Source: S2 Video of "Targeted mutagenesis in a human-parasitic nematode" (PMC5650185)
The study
The authors inject CRISPR-Cas9 components against unc-22, the gene for the large muscle protein twitchin, into the gonad of free-living adult females of the parasitic threadworm Strongyloides stercoralis. They then examine the infective third-stage larvae (iL3s) among the progeny.

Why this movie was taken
It is part of the swimming assay, in which larvae from injected females are compared with wild-type larvae from non-injected controls (filmed separately). One F1 iL3 (label "unc F1 iL3", the authors' name for this group) is in a 2-3 µl drop of distilled water on an agar plate, filmed through a stereomicroscope. Single panel, transmitted light, greyscale; no fluorescent marker or dye is described. The target site and delivery method for this individual are not stated; the matching figure used plasmids against site #1. Swimming recordings in the paper last 10 s; no clock is printed, and many of the file's 301 frames are repeats. Scale bar 200 µm.

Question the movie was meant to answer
How does an F1 larva from a female injected to target unc-22 move in water, in body shape, posture changes and distance covered?

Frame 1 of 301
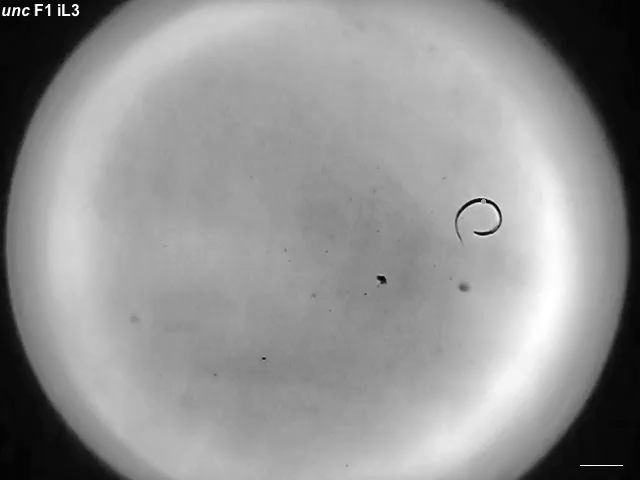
The larva is held in one deep bend, with almost its whole length curved the same way into an open ring about 200 µm across. The body narrows to a fine point at one end, probably the tail, and is blunter at the other, probably the head. Muscle along the inner side is presumably shortened relative to the outer side, but a single frame cannot separate a passing swimming bend from a sustained or poorly relaxed contraction.

A nematode bends because dorsal and ventral strips of body-wall muscle, driven by motor neurons, contract in alternation against a pressurised body cavity and an elastic cuticle. Coordinated bends travelling along the body push on the water; at this size viscosity dominates and there is no gliding, so forward travel requires continued, ordered bending. Twitchin, encoded by *unc-22*, is a giant kinase-containing protein of the thick filaments. In *C. elegans*, its loss disturbs control of contraction and relaxation, causing constant twitching and poor movement.

The experiment asks whether targeting *unc-22* impairs swimming in this parasite's infective larva. This individual's genotype is not given, and it could be mosaic, with some muscle cells edited and others not. What matters next is whether bends alternate, propagate and move it.

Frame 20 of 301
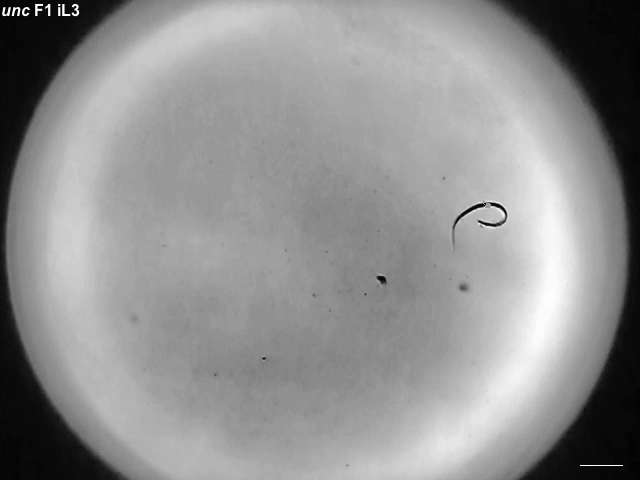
The larva's body-wall muscles are active, and the body keeps changing its bend, but the bending stays on one side and carries the animal almost nowhere. The blunt, probable head end first loosens and re-forms the open ring, then curls progressively inward until it meets the mid-body, and at once opens again into a narrow hook. The tail straightens late, while the middle of the body stays within a small fraction of a body length of where it began.

This rules out a rigidly fixed contraction, since muscle on the inner side must at least partly release as the curve opens. Each new posture differs from the last, so the muscle is cycling, not holding. No posture shows a clear opposite bend or a wave passing from end to end, so the strokes probably push water back and forth with little net thrust. That would fit poorly regulated contraction after twitchin loss, but a brief turn or pause in swimming could look similar. The file shows a new posture only about every third frame, so fine twitching, and the path taken within a fast stroke, cannot be resolved.

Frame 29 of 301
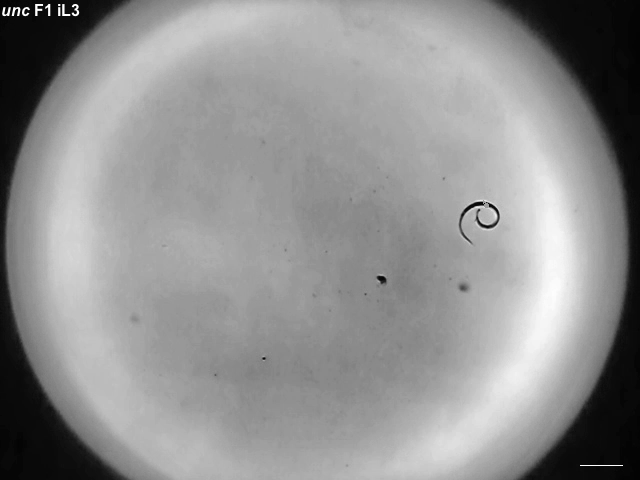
The larva re-coils, drawing both ends toward the side already bent, so muscle along one side is probably shortened over nearly the whole length while the opposite side is stretched. The open hook closes within one new posture: the probable head end swings inside the curve, and the tail, straight a moment earlier, bends the same way. The head then rolls further in, making a spiral, while the tail begins to ease out again.

The inner-side muscle in the front half therefore shortens promptly and keeps tightening over the postures available, so this is a stroke in progress and not evidence of a sustained hold. Because both ends curl to one side, with no opposite bend passing along the body, there is little thrust, and the mid-body stays essentially where it was.

The return to a coil strengthens the case for poor swimming coordination. It still does not show that twitchin is missing: an imbalance in motor-neuron drive or a prolonged deep turn could look alike.

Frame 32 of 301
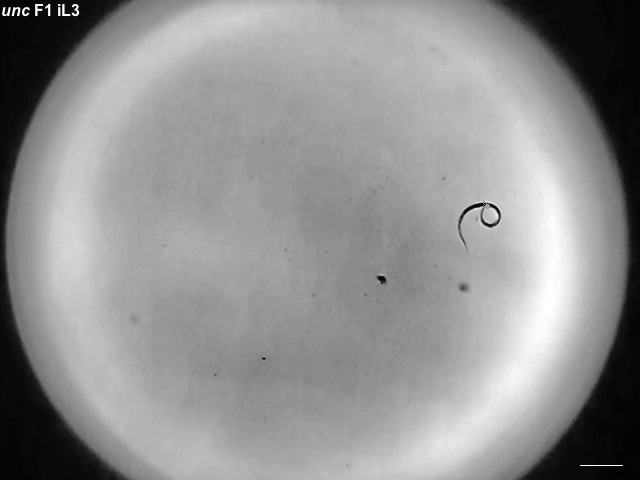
The larva now drives its two ends differently: the probable head end curls tighter while the tail lets go. The head end closes against or across the mid-body, turning the spiral's inner turn into a small, complete loop. The tail swings outward and straightens but does not bend the other way. Muscle on the inner side has therefore probably shortened further in the front half while its tension falls toward the tail, where the elastic cuticle and internal pressure could straighten the body without much antagonist contraction.

The ends can thus be controlled separately, which argues against one uniform cramp along the whole body. Yet with no opposite bend and the mid-body almost unmoved, the larva still gains no distance. An exaggerated head turn driven by motor neurons could look the same as faulty relaxation.

Only one new posture separates this moment from the last, so the order in which the two ends changed is not shown.

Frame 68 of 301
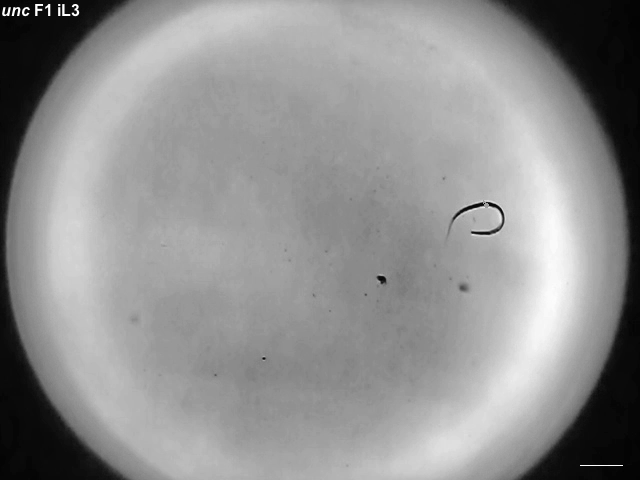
The larva flexes and releases its front half repeatedly, so the tight head loop was a stroke and not a locked contraction. The loop loosens, closes again against the mid-body, widens into an open ring with both ends drawn in, and then the probable head end moves in and out across the inside of the ring before one more tight curl. By the end the front segment is nearly straight, the strongest bend lies behind it, and the tail has swung outward.

Inner-side muscle therefore relaxes well enough for large, quickly repeated posture changes, which weakens the idea of sustained cramp. The bend shifting back from the head could be a partial wave, but no opposite bend follows it, so antagonist muscle probably serves mainly to straighten the body, helped by the elastic cuticle. These one-sided strokes would largely undo each other in viscous water, and the body's centre indeed moves less than about 10 µm.

Faulty contraction control or biased motor drive could explain this. The pale spot on the mid-body is a mark drawn to track it, so it gives no reason to think the larva is stuck.

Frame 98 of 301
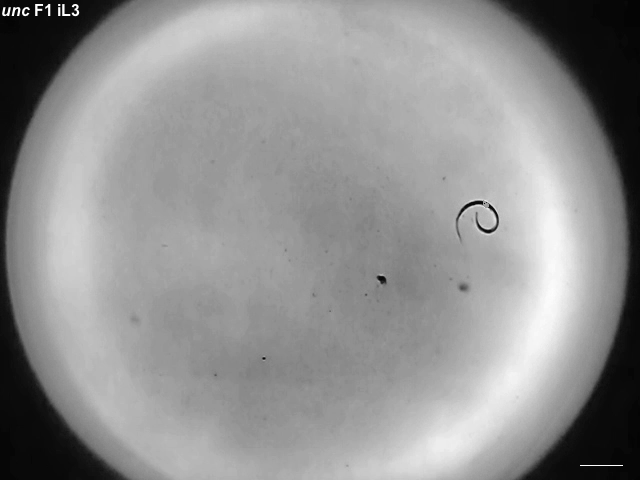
The larva makes further strokes to the same side, mainly with its front half, and again gains no distance. The probable head end swings slightly further open, then sweeps inward, closing the body into a ring and curling tight against the mid-body. It opens a second time into a wide hook, its front segment nearly straight with at most a very shallow reverse curve toward the tip, and then closes against the mid-body once more before beginning to ease out. The tail bends the same way as the ring closes and otherwise changes little.

Inner-side muscle in the front half is therefore cycling between shortening and release, and each release stops short of a real opposite bend. Weak or poorly timed antagonist contraction would probably give this pattern, whether the fault lies in muscle or in motor-neuron drive. So would a normal back-and-forth drive added to a steady one-sided contraction: the head would still beat, but around a bent position instead of a straight one.

The body's centre hardly moves while the ends swing around it, as expected when opposed phases of a stroke cancel in viscous water.

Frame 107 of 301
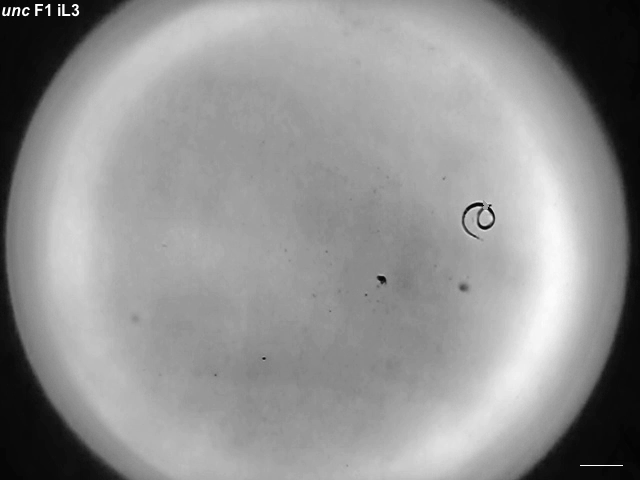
The larva answers its brief partial release with a deeper stroke to the same side, and this contraction reaches the tail last. The probable head end, which had been lying inside the ring, curls back to the mid-body and closes a small loop. It then tightens until its tip crosses the mid-body and projects beyond it. Only afterwards does the tail bend clearly inward.

This head-before-tail order suggests that bending is still coordinated along the body, as motor neurons passing activity backward would produce, though it rests on three postures. The missing element is probably alternation: inner-side muscle is re-engaged before antagonist muscle has made an opposite bend. The larva coils more compactly in place instead of sending a travelling wave against the water, and gains no distance.

That pattern is compatible with twitchin loss disturbing contraction and relaxation, but also with biased motor drive.

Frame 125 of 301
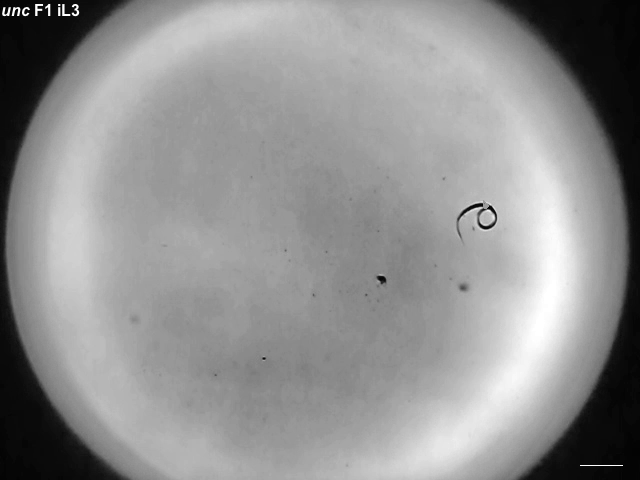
The larva completes another release-and-recoil cycle with its front half, again to the same side and again without travelling. The tail lets go first, swinging outward and nearly straightening while the probable head end still lies against the mid-body. The front half then opens into a wide hook before curling back into a small, round loop.

Inner-side muscle can therefore relax and shorten again promptly, but its release once more ends without a clear opposite bend. Cuticle elasticity and internal pressure could do much of the opening, with antagonist muscle weak, late or quickly overridden.

The tail stays extended through this new head stroke, so the head-to-tail order seen in the last cycle is not reproduced here, at least not yet. Coupling along the body may be unreliable, whether from patchy muscle defects in a mosaic animal or from irregular motor drive.

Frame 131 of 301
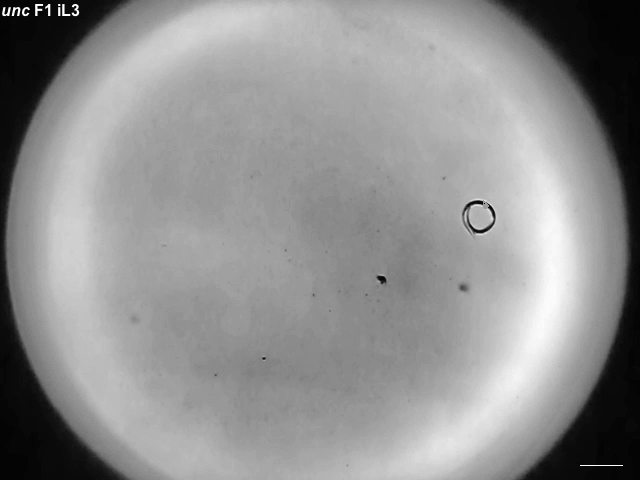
The larva releases its tight front-half curl while its rear half bends in, so curvature that was concentrated near the head becomes shared along almost the whole body. The head loop first loosens, with the front segment nearly straight across its inside. The front then opens further as the tail curves the same way, until the two ends overlap in a round ring about 150 µm across.

Inner-side muscle is probably relaxing in front while shortening, or regaining tension, behind. This delayed tail bend revises the last note: head-to-tail order does return in this cycle, so coupling along the body looks less unreliable than I suggested. A backward-passing bend would fit, though only two distinct steps are visible.

No opposite bend forms behind the head, so the larva swaps one coil for another, its mid-body stationary. Alternation between the two sides still seems the weak point, from faulty muscle control or biased motor drive.

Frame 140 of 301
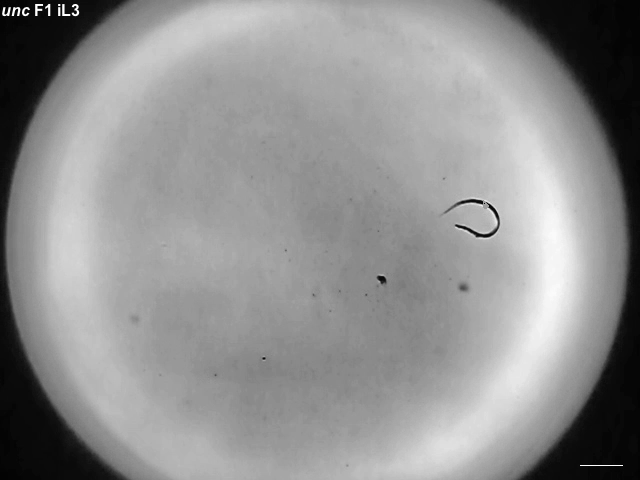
The larva lets both ends out of the ring, and its head region shows the clearest bend so far toward the other side. The front segment straightens as the tail swings outward. The ends then separate in further steps, until the body is an open hook whose strongest bend lies behind the front segment. From there toward the probable head tip, the body now curves slightly the opposite way.

Elastic cuticle and internal pressure could straighten a relaxed body, but a reversed curve suggests that antagonist muscle is pulling, at least near the head. If so, my earlier view that release always stops before a real opposite bend needs softening: alternation may be weak or confined to the front and not absent. Water drag on the swinging front could also bow it slightly.

The reversed curve is shallow and has not travelled backward, and the body's centre has not moved measurably, so the larva still gains no distance. Faulty contraction control and biased motor drive both remain possible.

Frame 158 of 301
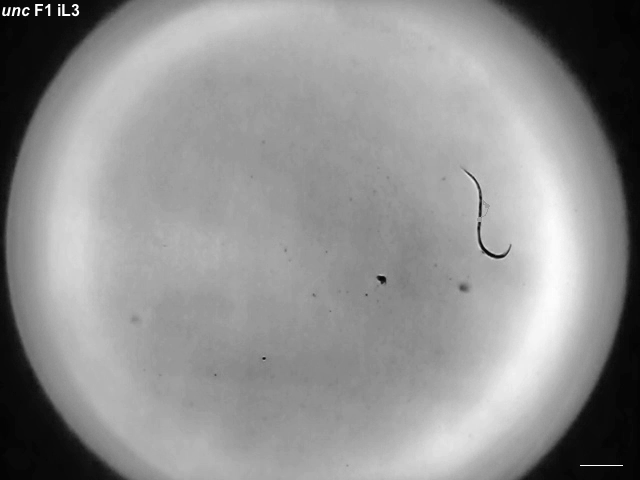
The larva now bends its front half strongly to the other side, while the older bend passes back toward the tail. The head first flips outward, giving a clear S-shape, and the body then unrolls almost straight behind a sharp head hook. That hook partly relaxes, then re-forms on the same new side and deepens into a broad J, with the original curve left only near the tail.

Antagonist muscle must therefore shorten effectively, and the two opposed bends indicate ordered, head-to-tail activity. My view that this side was weak or confined to a shallow bend near the head was wrong. The one-sided coiling was probably a long-lasting bias in drive or relaxation, or a deep turn.

The mid-body shifts about 70 µm and the centre of the whole body about 45 µm, less than a tenth of a body length, and uncoiling accounts for much of that. Whether alternation continues will show if this is swimming.

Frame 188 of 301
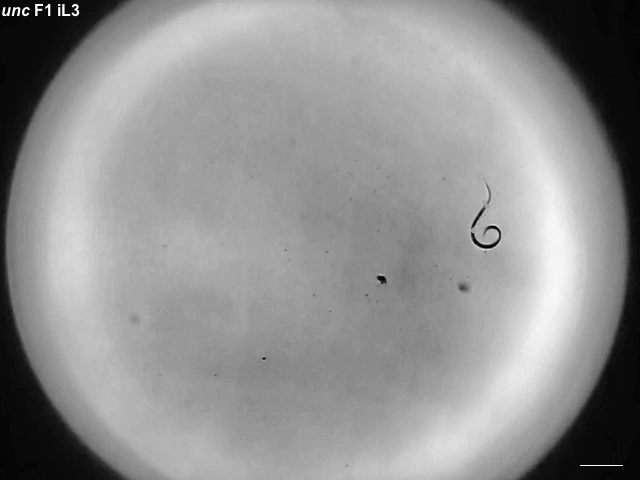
The larva does not continue the alternation; it coils again, now with its front half curled toward the newly adopted side. The J first opens until the front is nearly straight, with only a small hook at the probable head tip. The hook then deepens in steps into a loop, partly lets go, and closes again into a tight spiral. The tail keeps a shallow curve of the original sense, so the two bends coexist as a lopsided S.

Deep coiling can therefore occur on either side, which argues against a permanent weakness of one muscle strip and revises my idea of a lasting bias toward the original side. The partial release and re-closure repeat, on this side, the same-side strokes seen earlier. The fault may instead be in ending each bend, through poor relaxation or repeated motor drive to the same side, either of which would delay the opposing bend. A normal deep turn remains possible.

The mid-body shifts about 60 µm, but the centre of the whole body hardly moves, so the shift comes from recoiling and not from swimming.

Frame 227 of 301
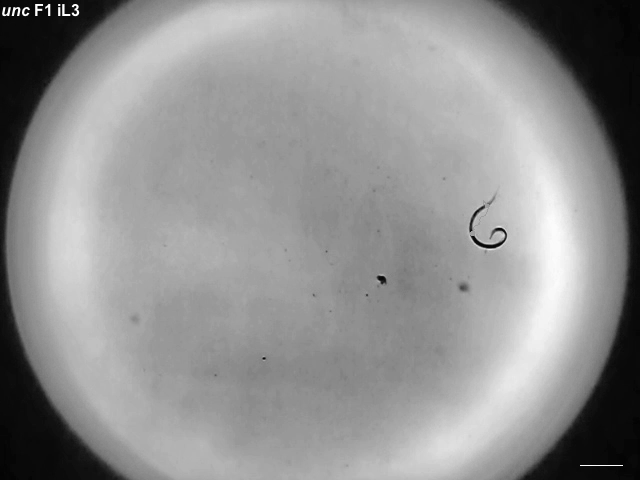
The larva's new bend spreads backward from the front half, replacing the last of the original curve, while the head keeps beating within that bend. The tail's old bend straightens first, then the rear half arches to the new side in a fairly quick step, so the lopsided S becomes one long curve with a nearly straight tail. This again suggests that muscle is recruited in head-to-tail order, although elastic recoil could account for the tail straightening.

The probable head end opens and re-tightens its curl several times, at intervals of roughly nine frames, and nearly closes a loop before loosening again. The wild-type larva of the same assay, filmed separately, completes a full side-to-side beat in about nine frames. So the rhythm driving the head is probably present at near-normal tempo here, but it swings around a strongly bent position and never carries the front across to the other side. Persistent tension on the inner side, from incomplete relaxation after twitchin loss, would fit, and so would steady extra motor drive. With about three postures per beat the tempo is only approximate, and fine twitching is unresolved.

The mid-body barely moves, as expected when one side stays bent.

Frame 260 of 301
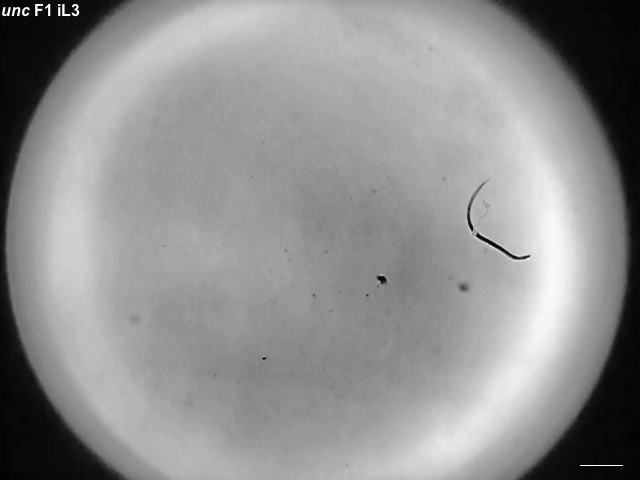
The larva finally ends the front part of its long-held bend, but only after another stroke to the same side. The probable head first curls into a closed loop while the tail arches the same way. The loop then opens to a hook as the rear half nearly straightens. Next the rear arches again while the front opens further, and the front half unrolls almost straight, leaving only a slight hook at the head tip and a gentler tail curve.

Inner-side muscle in front can therefore relax almost fully, so the persistent tension I inferred is not permanent: it declines over successive strokes and then lets the front straighten. The rear bending as the front opens again fits activity passing backward, though too few steps are visible to prove a wave.

No clear opposite bend follows yet. The mid-body stays almost in place, and its drawn track spans only about 150 µm, roughly a quarter of a body length. Delayed relaxation after twitchin loss or a slowly fading bias in motor drive would each fit.

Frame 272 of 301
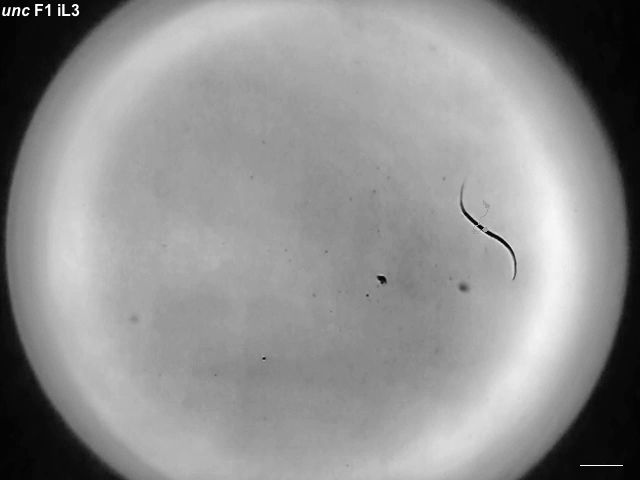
The larva completes the alternation it had been delaying: muscle on the originally bent side shortens again in the front half while the last bend moves toward the tail. The slight hook at the probable head tip straightens, then the front segment swings past straight and arches in the opposite sense. Behind it, the rear curve shifts from near the mid-body to nearer the tail, leaving a clear, open S.

This is the second change of side seen, now in the reverse direction, so both muscle strips can produce an opposing bend and activity can pass from head to tail. Any defect therefore lies more in when a bend ends than in whether the next can form. Intermittently poor relaxation after twitchin loss, perhaps in a mosaic animal, would fit, as would biased motor drive.

The tracked mid-body point moves about 50 µm headward, but the centre of the whole body moves only about 10 µm, so this is mostly unbending and not thrust. One exchange is not yet sustained swimming.

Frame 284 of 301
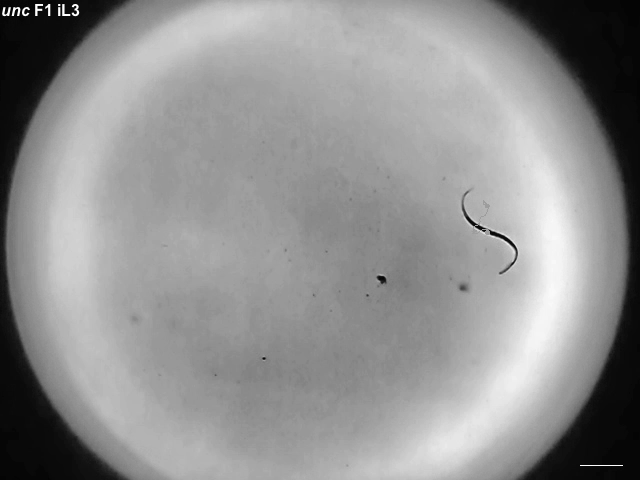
The larva holds both opposing bends and deepens them in place, so dorsal and ventral muscle are shortening together in different halves of the body without a wave clearly passing through. The probable head end curls inward in steps to a hook, and then opens slightly. The tail first straightens, as if the older bend were running off the end, but then curves again to the same side, more strongly than before. The crest of the front bend moves back only slightly.

The side-to-side exchange therefore has not yet become a travelling wave. The renewed tail bend suggests that muscle there was re-engaged or never fully released, much like the repeated same-side strokes seen earlier in the front half. Poor control of relaxation after twitchin loss would fit, as would irregular motor drive. In viscous water, bends that grow and shrink in place give little thrust, and the mid-body shifts only about 15 µm.

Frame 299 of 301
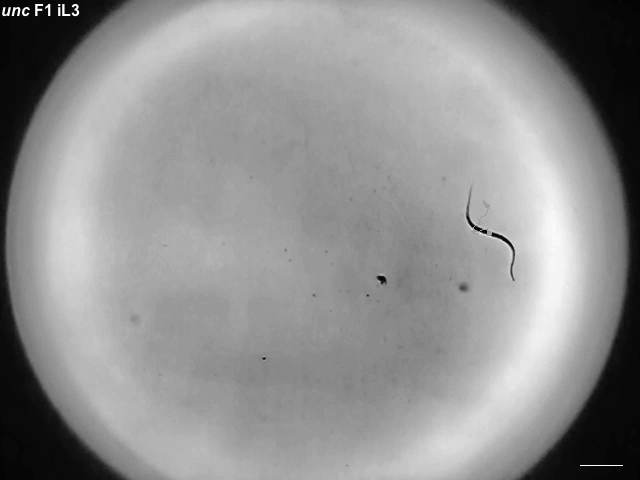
The larva finally lets go of its front bend and begins the next opposing one, so alternation resumes, but again after an extra same-side stroke. The probable head end first tightens its hook, then loosens it in steps. It next swings out quickly, leaving a shallow reversed curve near the tip, which suggests antagonist muscle is engaging there, although drag could add to it.

The tail releases, bends again and then straightens, so muscle tension there is also changing. The remaining rear curve lies nearer the mid-body, not further toward the tail, so a wave running smoothly off the end is not shown.

The mid-body shifts only about 10 µm, and its whole drawn track still spans about 150 µm. Over the recording, this larva can bend strongly both ways and its front half keeps beating, but several strokes fall on one side before each change of side, so little distance is gained. A slowly shifting, one-sided tension laid over a swimming rhythm would give this. Disturbed relaxation after twitchin loss, possibly mosaic, could supply it, but without this animal's genotype biased motor drive remains possible, and twitching itself was not resolved.

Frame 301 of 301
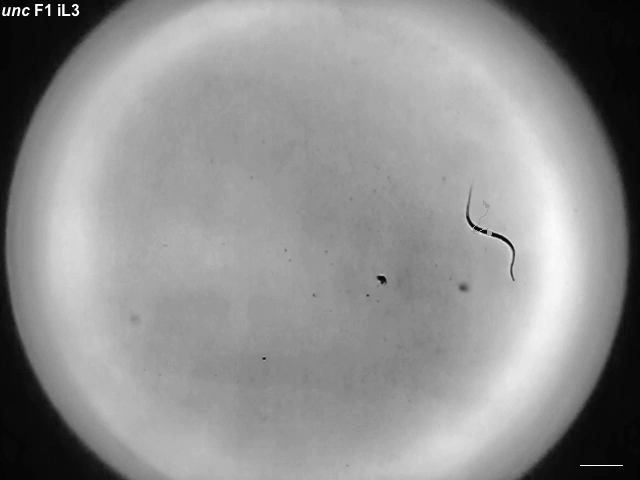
The larva's last frames repeat a single posture, so nothing new happens: the front half keeps its open bend with the shallow reversed curve near the probable head tip, the rear curve stays in place, and the mid-body does not move. This stillness says nothing about whether muscle is holding tension or relaxing.

The recording therefore ends before showing whether the new curve near the head would grow and pass backward as a proper swimming bend. What stands is that both muscle strips work and the front half beats repeatedly, but changes of side are rare and the body's centre ends only about 0.1 mm from its start. The separately filmed wild-type larva, by contrast, alternates sides on every beat, passes each bend from head to tail and crosses much of the drop. Disturbed contraction and relaxation after twitchin loss would fit the difference, but one animal of each kind and an unknown genotype leave that link unproven.

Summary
A nematode swims when motor neurons make dorsal and ventral body-wall muscle shorten in alternation, sending bends along a pressurised body with an elastic cuticle. Because water is viscous at this scale, only ordered, travelling bends give lasting thrust. There is no printed clock, so times are frame numbers; a new posture appears only about every third frame, so stillness between is repetition.

From frames 1 to about 131, this larva repeatedly coiled and uncoiled toward one side, mostly with its front half, so muscle on that side could both shorten and release. A shallow opposite curve appeared near the probable head by frame 140. By 158 the front half had bent strongly to the other side while the older bend passed tailward. The larva then coiled toward this new side (188), extended that bend backward while the head curl opened and re-tightened several times (227), and unrolled its front only by 260. It switched back by 272, held two opposing bends nearly in place (284), and began another reversal by 299. Its mid-body track spanned about 150 µm, roughly a quarter of a body length, and the body's centre ended only about 0.1 mm from its start.

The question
The movie answers the descriptive question clearly for this larva but only partly addresses the gene's role. The larva takes deep rings, hooks and tight coils, repeats strokes to one side, and changes side only a few times (frames 20–131, 158, 188, 272, 299). Bends sometimes spread from head to tail (131, 158, 227), but no sustained swimming wave follows. The wild-type larva in S1 Video differs plainly: it makes open S-shapes, bends to alternate sides in every beat of about nine frames, passes bends from head to tail, and travels about 2.5 mm along its path in a recording of the same number of frames. Here both sides can bend strongly, so the larva is not paralysed. Poor relaxation after twitchin loss would fit, but its genotype is unknown, each group is represented by one animal, and twitching is not resolved.

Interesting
The swimming rhythm may survive while its midpoint is displaced. The front half opens and closes about every nine frames, clearest between 149 and 260 and close to the wild-type beat, but around a bent posture. Lingering tension in one muscle strip or steady extra motor drive could do this. Confidence is moderate for the rhythm, because each beat is sampled only about three times, and low for its cause. Faster filming and muscle calcium imaging in genotyped and wild-type larvae could separate them.

The bias changes side. The larva coiled one way until about 131 and the other way from 176 to 257, so a permanent defect in one muscle strip is unlikely. Slow relaxation of whichever side was last active is one guess, a prolonged turn command another. Confidence is low; many reversals would need scoring, with wild-type turns as the control.

The rear and front can act differently: the tail releases while the head curls (32), and re-bends to the same side (284). This could reflect mosaic editing, which is known in some F1 infective larvae of this species (PMC12663616), or normal regional control. Confidence in mosaicism is low. Twitchin staining after filming could map affected muscle.

